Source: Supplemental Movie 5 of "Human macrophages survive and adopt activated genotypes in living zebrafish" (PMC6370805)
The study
The authors inject human monocytes or macrophages into zebrafish larvae, into the hindbrain or the circulation, and examine the fate of the human cells and how the host's innate immune cells respond to them.

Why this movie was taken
It is a comparison for movies of injected human U937 cells. Polystyrene beads (1 µm diameter, rhodamine, red) were injected into the hindbrain of a 2 days post-fertilization mpx:GFP larva, in which neutrophils are green. The methods list the line as mpx:GFP/flk:mCherry (vessels red), but the movie legend and labels name only neutrophils and beads. The larva was anaesthetised and embedded in agarose. Top: overview of the larva, with a white box marking the imaged region (scale bar 500 µm). Bottom: time-lapse of that region, with brightfield (left) and fluorescence only (right), scale bars 50 µm. Frames are average intensity projections of 3D stacks, one per minute, starting about 1 h after injection. The printed clock runs from 00:00 to 02:19 (h:min); the legend says 3 h.

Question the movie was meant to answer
How, if at all, do the host neutrophils respond to injected beads in the first hours after injection?

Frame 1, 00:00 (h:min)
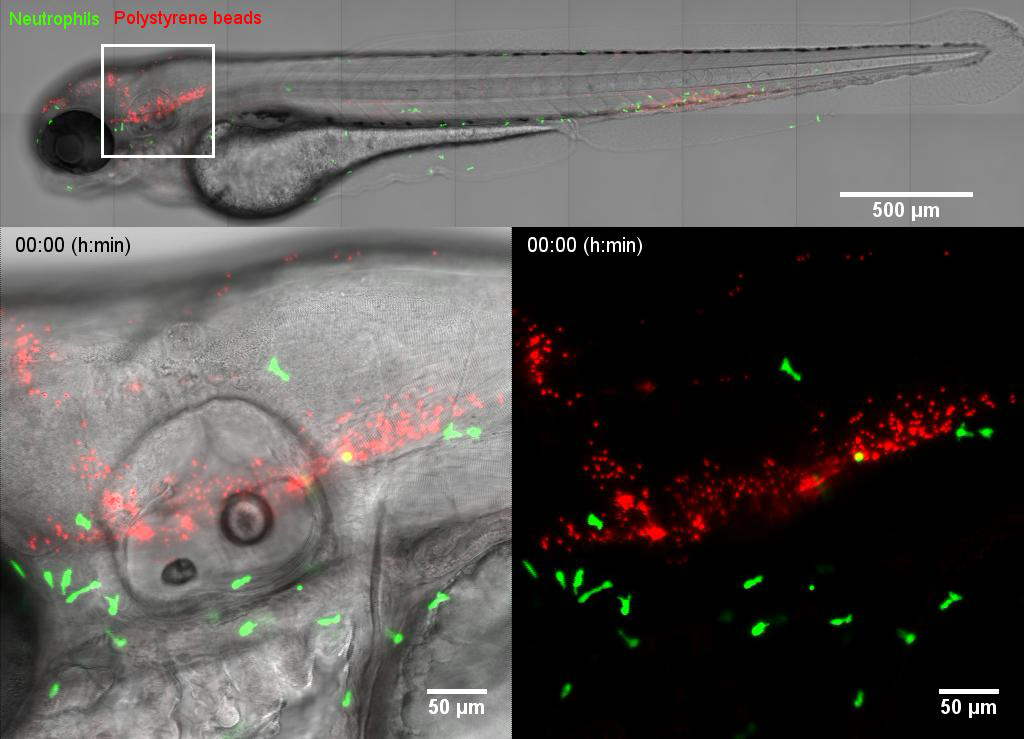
The hindbrain of this 2-day larva holds an inert challenge, 1 µm polystyrene beads, and the responders we can follow are the host's own neutrophils, marked by mpx:GFP. At this age innate immunity works alone. In other zebrafish studies, neutrophils crawl quickly through tissue toward damage or microbial signals, yet take up fluid-borne particles poorly compared with macrophages, which are unlabelled here. Beads release no signals of their own, so the movie asks whether a particle alone, with the needle wound, draws neutrophils in, as a baseline for injected human cells.

About an hour after injection, neutrophils have not massed on the beads. Most lie in the tissue beneath the otic vesicle (the ear sac with its two otoliths) and between ear and eye. Many are elongated or forked, shapes typical of crawling cells, though one frame cannot show movement. A few sit close to beads, at both ends of the bead-rich band that runs across the ear's level, and one lies above the ear. One round spot combines both signals; it could be a neutrophil holding beads, mere overlap in depth, or autofluorescence. Red signal in the tail's blood-forming region suggests that some beads entered the circulation, although labelled vessels could contribute.

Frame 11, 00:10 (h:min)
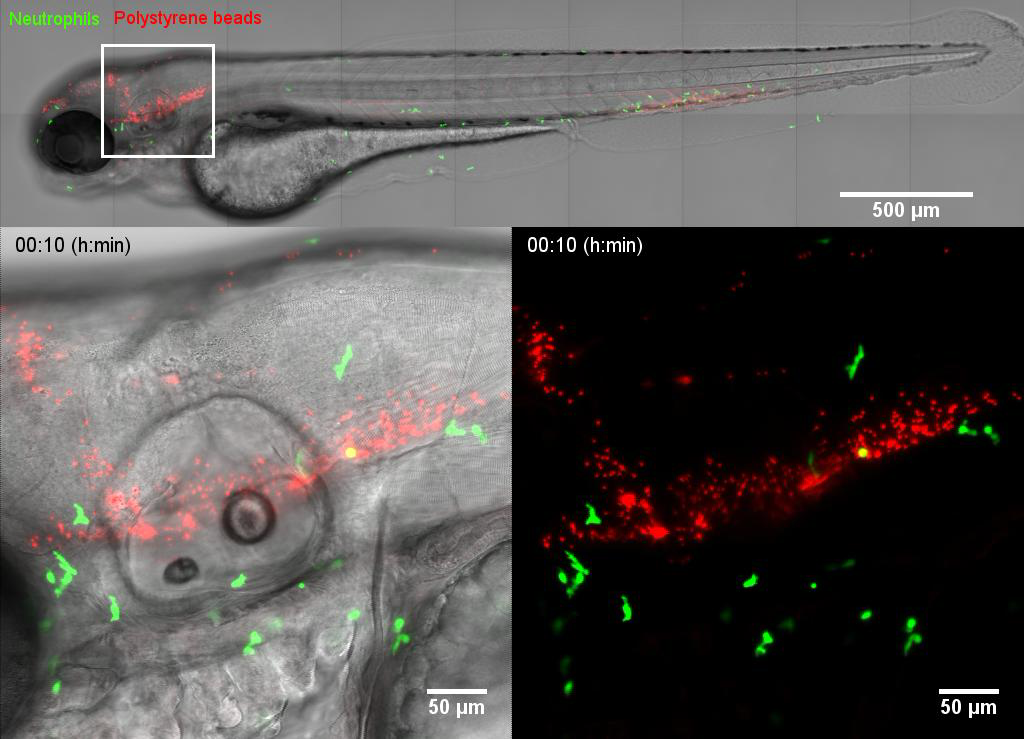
The neutrophils are patrolling the tissue rather than homing on the beads. The cell above the ear is the clearest case: it crawled about 65 µm in three minutes to the upper edge of the bead band, slowed there for about a minute, then turned away and by nine minutes was well above the band again, before turning back down in the last minute. A cell steering up a strong attractant gradient would be expected to linger at the source, so this to-and-fro path probably reflects random search, though one cell cannot rule out a weak cue.

Between eye and ear, neutrophils extended, shortened and regrouped; one briefly reached the beads, then the group gathered below them. The neutrophils at either end of the band changed shape but stayed nearby. The main bead band kept its arrangement, with no obvious carriage by neutrophils. A sparse row of beads above the ear did move, sliding about 30 µm tailward in step with no neutrophil attached, so something other than these cells is transporting it. The round double-signal spot neither crawled nor changed shape; a resting, rounded or dying cell lying over beads, or autofluorescence, remains possible.

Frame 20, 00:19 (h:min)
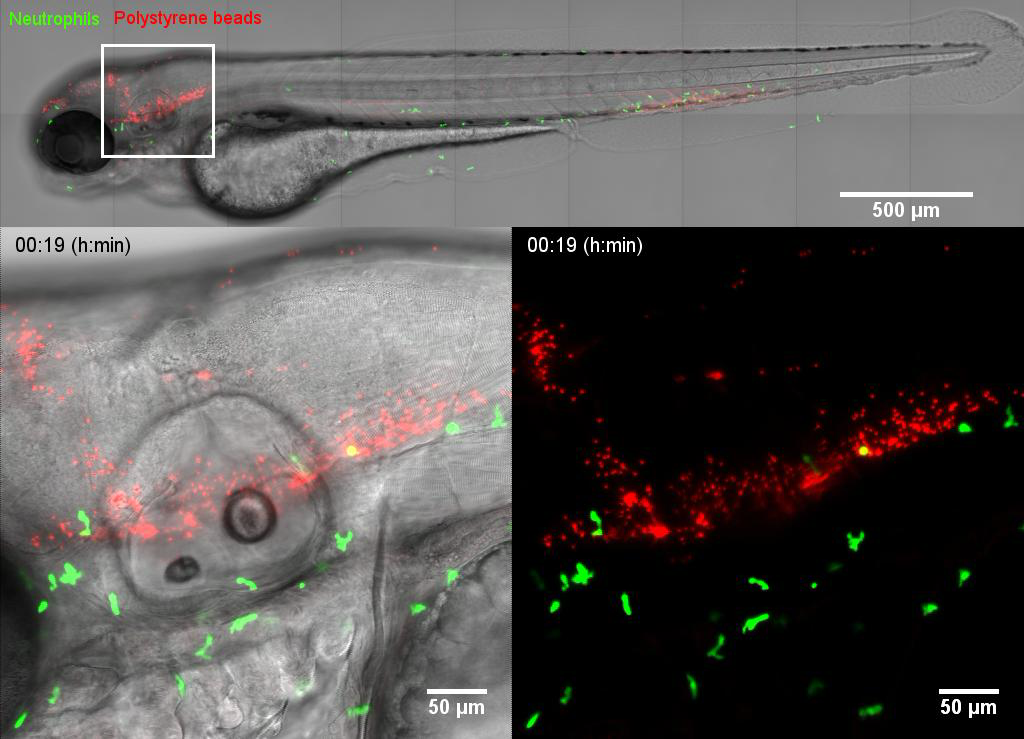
The neutrophils still treat the beads as something to pass rather than a target. The cell above the ear paused for about a minute at the band's upper edge, crossed the band beside the double-signal spot between about 13 and 16 minutes, overlapping the spot on the way, and kept going to the tissue behind the ear. It covered roughly 150 µm at about 17 µm per minute, so it is fully able to migrate. So brief a pause argues against a strong local attractant, although in projection it may have passed at another depth without touching beads. The spot stayed put.

At the eye-side end, neutrophils probe the bead edge more often. One briefly reached it and withdrew; another stretched alongside the beads, then shortened with a small overlapping signal at its lower end, possibly a bead held or merely overlain. At the opposite end, one neutrophil rounded up while its neighbour crawled away. Below the ear, cells keep patrolling. There is no net gathering at the main bead band, whose pattern is essentially unchanged, while the sparse bead row above the ear has slid on tailward by nearly 30 µm without any neutrophil.

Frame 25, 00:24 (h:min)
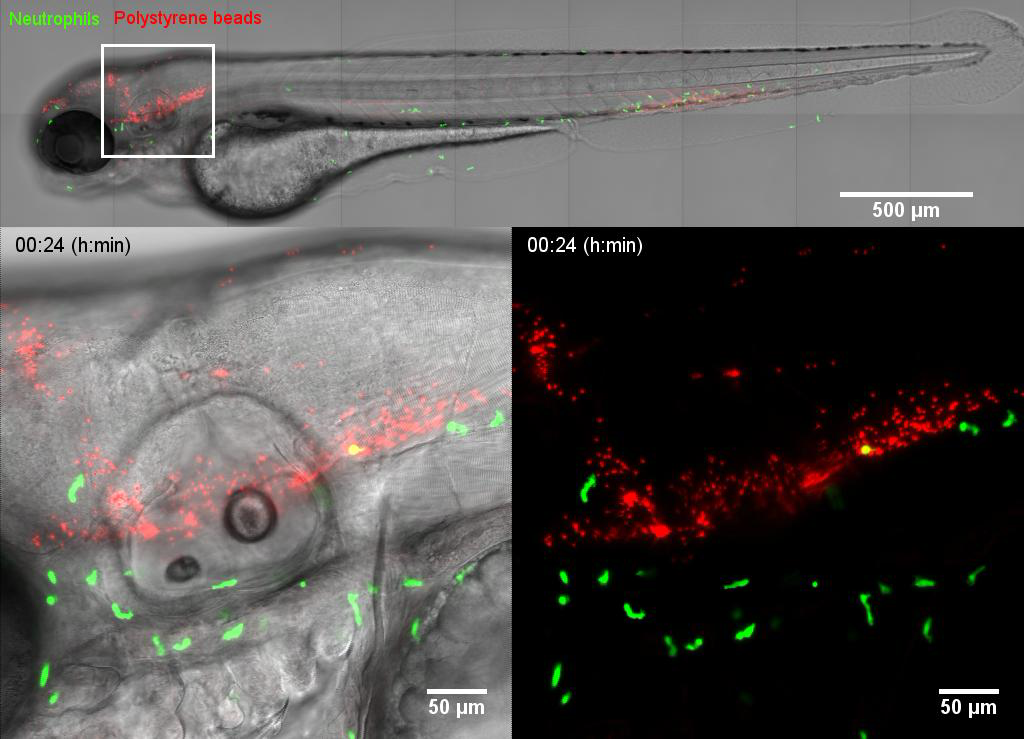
The neutrophils are still surveying tissue, with traffic leaving the beads about as readily as approaching them. Behind the ear, one neutrophil crawled some 55 µm away from the bead band in five minutes. A dimmer cell, probably deeper or spanning few optical slices, passed over the dense bead streak at the ear's rear margin and emerged below it without stopping. Between eye and ear, the group briefly lined up and then spread apart, with no sign of the reinforcing recruitment that produces swarms in other neutrophil responses.

The main exception is the neutrophil at the eye-side edge, which moved about 30 µm up along the scattered beads and elongated. No bead signal visibly travels with it, so its earlier overlap was probably superposition, though a single dim bead could be missed. At the opposite end, the rounded neutrophil stretched out again, showing its rounding was a pause rather than death. The double-signal spot remains immobile.

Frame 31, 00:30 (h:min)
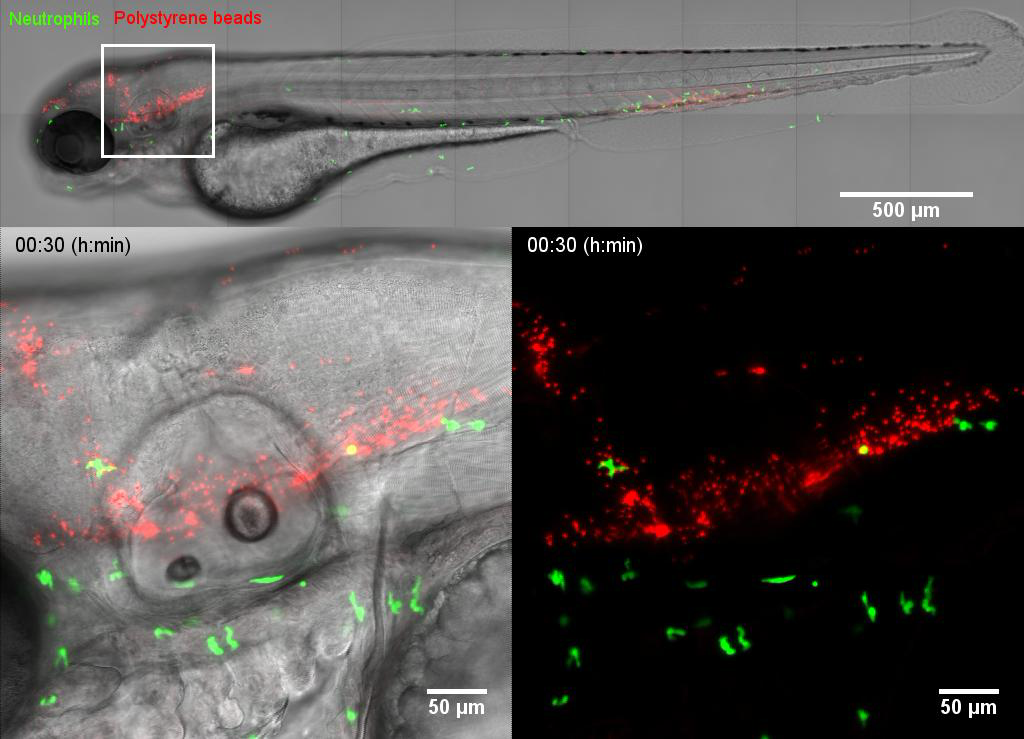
One neutrophil now does what none did before: it stays among the beads. The cell at the eye-side edge crawled roughly 25 µm up into the scattered beads by about 27 minutes, then stopped and changed from an elongated crawler to a branched, star-like cell. For the last few minutes it has extended and withdrawn arms there, with bead signal overlapping its body. It is probably probing the beads by touch, and may be taking some up, but a pause before turning would look similar and projection cannot prove contact.

The response remains local. At the opposite end, two neutrophils have drawn closer along the bead margin, while those beneath the ear keep crawling and regrouping without converging.

The sparse row of beads above the ear kept sliding tailward, another 20 µm or so at 3 to 4 µm per minute, holding its spacing with no neutrophil attached. Such lockstep motion suggests passive transport rather than separate cells carrying beads. Free cerebrospinal fluid is a poor match, because its cilia-driven flow in the embryo's central canal is estimated at about 10 µm per second [PMC10617989]; the beads may instead ride on one slowly moving strand or sheet.

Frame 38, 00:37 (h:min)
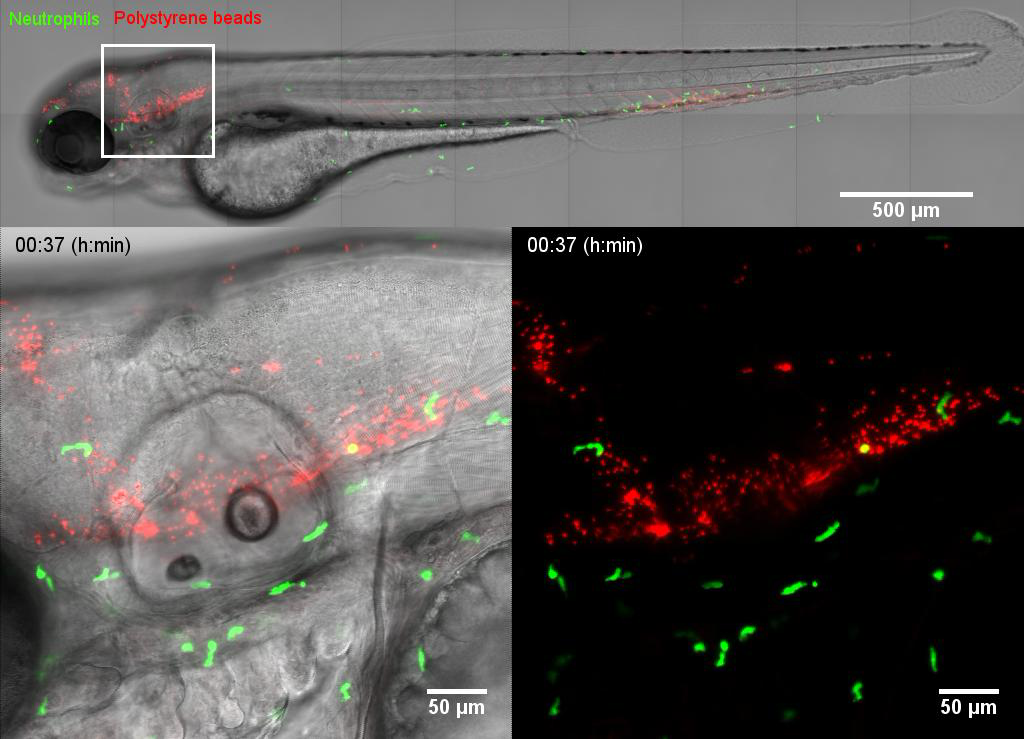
The stay among the beads at the eye-side edge was temporary. That neutrophil lost its star shape, stretched, bent and by 37 minutes had crawled about 25 µm away along the scattered beads and past their margin. No bead signal clearly travels with it, so the earlier overlap is better explained by probing or superposition than by uptake, though one dim bead could be missed.

At the opposite end, the paired neutrophils separated. One crawled into the bead band by about 34 minutes and is still there, changing shape, while its neighbour moved off tailward. Bead visits are thus brief and individual, and the first visitor drew no obvious followers.

Under the ear, one neutrophil crawled about 55 µm up along the rear of the vesicle as another came eyeward beneath it, so traffic runs both ways, probably guided by tissue boundaries. The bead row above the ear drifted another 20 µm or so tailward, still without neutrophils, supporting passive transport. The double-signal spot stayed put.

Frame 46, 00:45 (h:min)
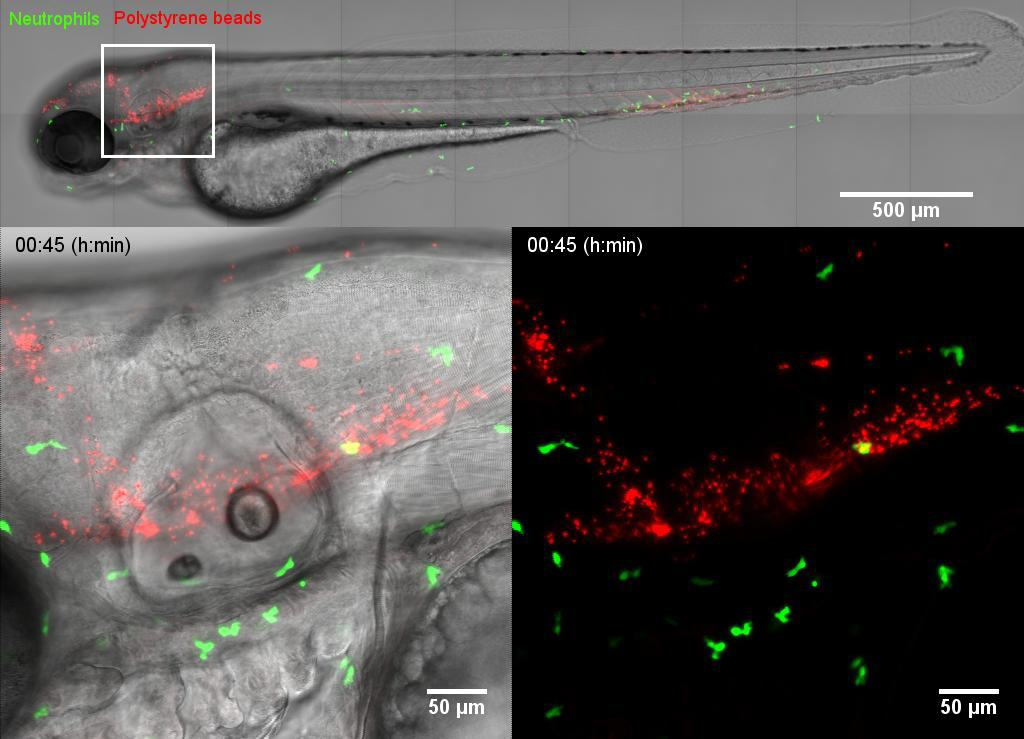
The neutrophils still visit beads briefly and without gathering. The one inside the band at the end away from the eye kept changing shape there until about 42 minutes, then stretched and crawled some 40 µm up and out. It now lies near the tailward end of the drifting bead row, which moved on another 30 µm or so.

The new event is at the immobile double-signal spot. The dim neutrophil from behind the ear crawled about 35 µm up to it, touched its lower edge in projection from about 40 minutes, and by 44 to 45 minutes overlapped it. It may be probing the spot, perhaps a bead-laden, resting or dying cell, but superposition remains possible.

Elsewhere, the former eye-side visitor went nearly 50 µm further from the beads by 42 minutes, then came part of the way back. The neutrophil at the rear of the ear turned back before reaching the band. Three cells beneath the ear bunched at about 40 to 42 minutes, then separated, so contact did not grow into a swarm. Another neutrophil appeared at the hindbrain roof and is crawling down into view.

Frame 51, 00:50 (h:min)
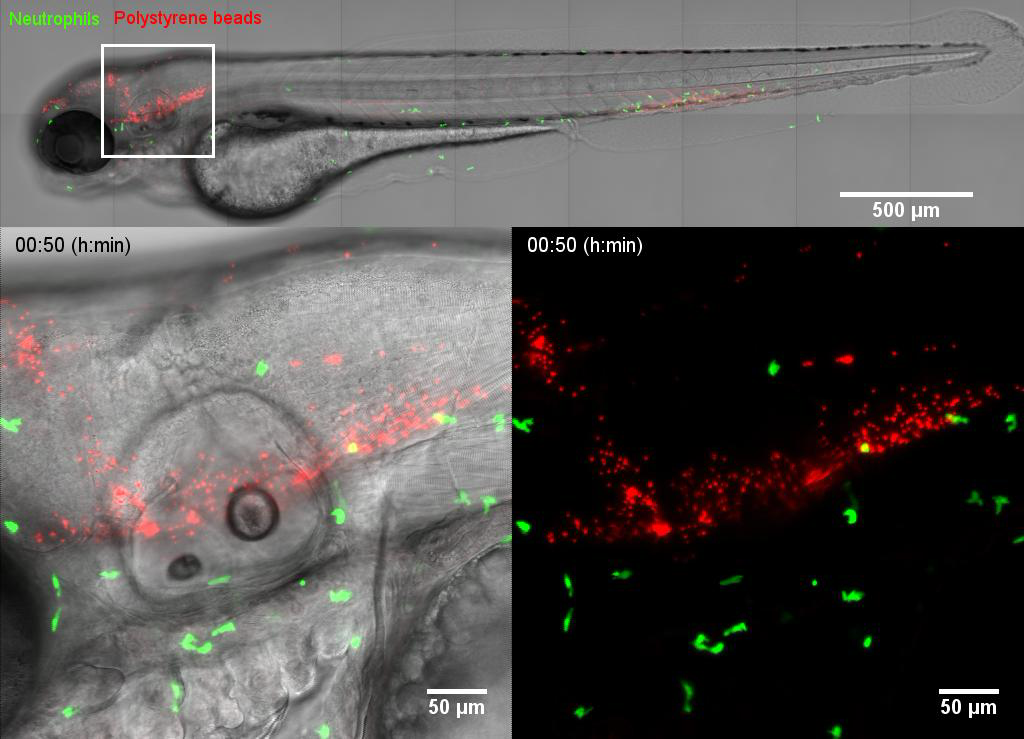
The encounter at the double-signal spot was brief. The dim neutrophil covering it at 45 minutes slid off within a minute or two and crawled roughly 30 µm down the rear of the ear. The spot stayed in place with both signals, so it was neither carried off nor held the neutrophil's attention; a touch is possible, but so is passing at another depth. A second neutrophil climbed about 60 µm up the same margin until the two lay side by side, supporting shared tissue paths.

The neutrophil that had left the bead band turned back, re-entered by about 48 minutes and is still there, overlapping bead signal. Return visits fit local searching; a weak cue or uptake remains possible.

The roof neutrophil crawled about 100 µm down at nearly 20 µm per minute, reached the headward end of the drifting bead row at 49 minutes, then rounded slightly beyond it as the row moved on tailward. The former eye-side visitor withdrew further. Cells beneath the ear bunched again without swarming.

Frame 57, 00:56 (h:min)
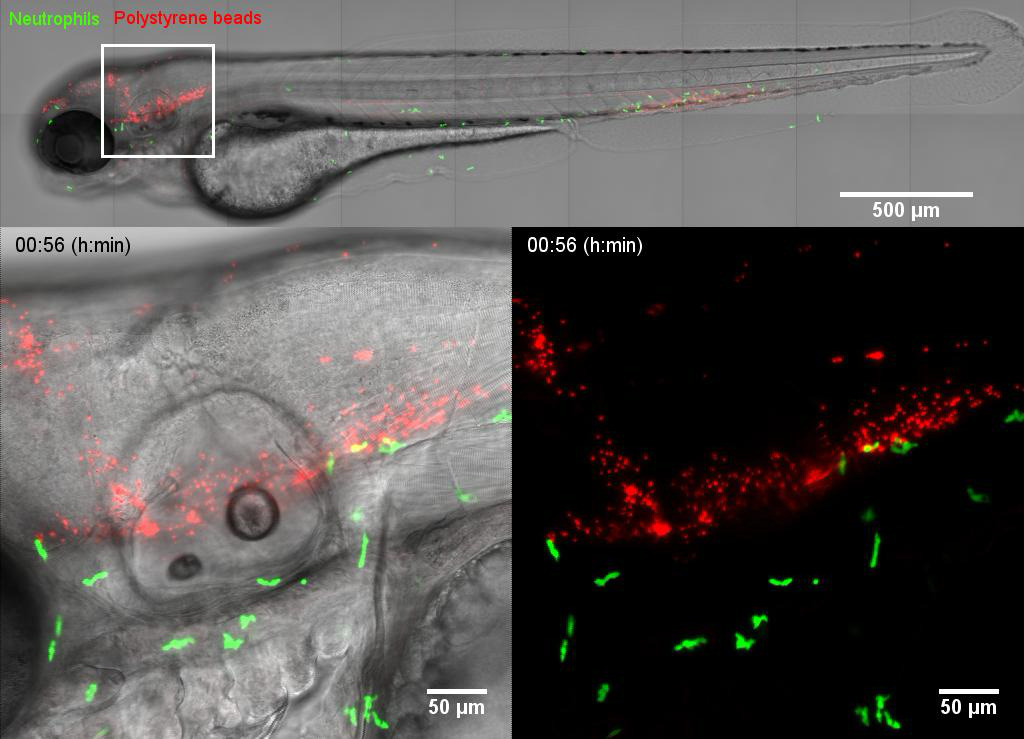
The round double-signal spot now behaves like a living neutrophil: after nearly an hour without changing shape it has put out a short arm on its tailward side. It is probably a resting neutrophil lying on or over beads that is starting to move, though a piece of a neighbouring cell could look similar for one frame.

Two other neutrophils converged on its neighbourhood, the nearest thing yet to a shared destination. The roof cell left the drifting bead row, crawled about 50 µm down in two minutes, then slowed at the band above the spot. It dimmed there, probably by moving deeper, and by 56 minutes had slipped to the dense streak at the ear's rear. The neutrophil inside the band crawled about 50 µm along it to beside the spot. A weak local cue is possible, but two arrivals could be chance.

Elsewhere, a neutrophil slid past the band's eye-side tip, and another approached the headward beads, then left. Cells below and behind the ear crawled up to about 100 µm away, toward the yolk. The bead row slid nearly 30 µm further in step and without them, again pointing to passive transport.

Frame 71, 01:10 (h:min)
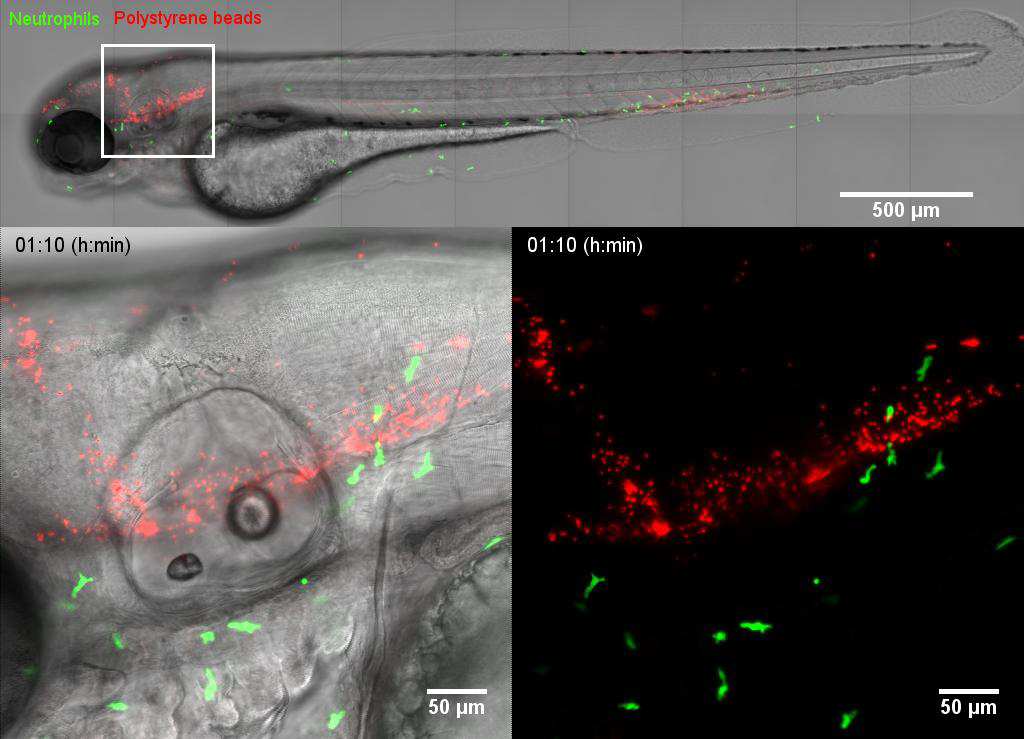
The round neutrophil at the double-signal spot has woken up and crawled away, leaving the beads behind. The arm it put out at 56 minutes persisted, its body shifted about 8 µm tailward by 1:01, and between 1:06 and 1:07 it elongated and left, moving about 25 µm up through the band by 1:10. The bead signal at its old site did not fall when it went, and wherever the cell overlaps beads now, the same signal is there without it. The double signal is therefore best explained as a resting neutrophil superimposed on a stationary bead cluster, in contact or at another depth; a bead or two taken up would be missed. Other neutrophils overlapped it at 58 minutes and again at about 1:04 to 1:05, so contact may have roused it, or the timing may be chance.

Another neutrophil crossed the band and reached the drifting bead row, which moved about 80 µm tailward, now at 5 to 6 µm per minute. A further cell climbed roughly 100 µm along the ear's rear margin, leaving about six neutrophils around this end, perhaps a weak local gathering. Meanwhile the eye-side beads lost their visitor, and cells beneath the ear bunched until about 1:09, then separated.

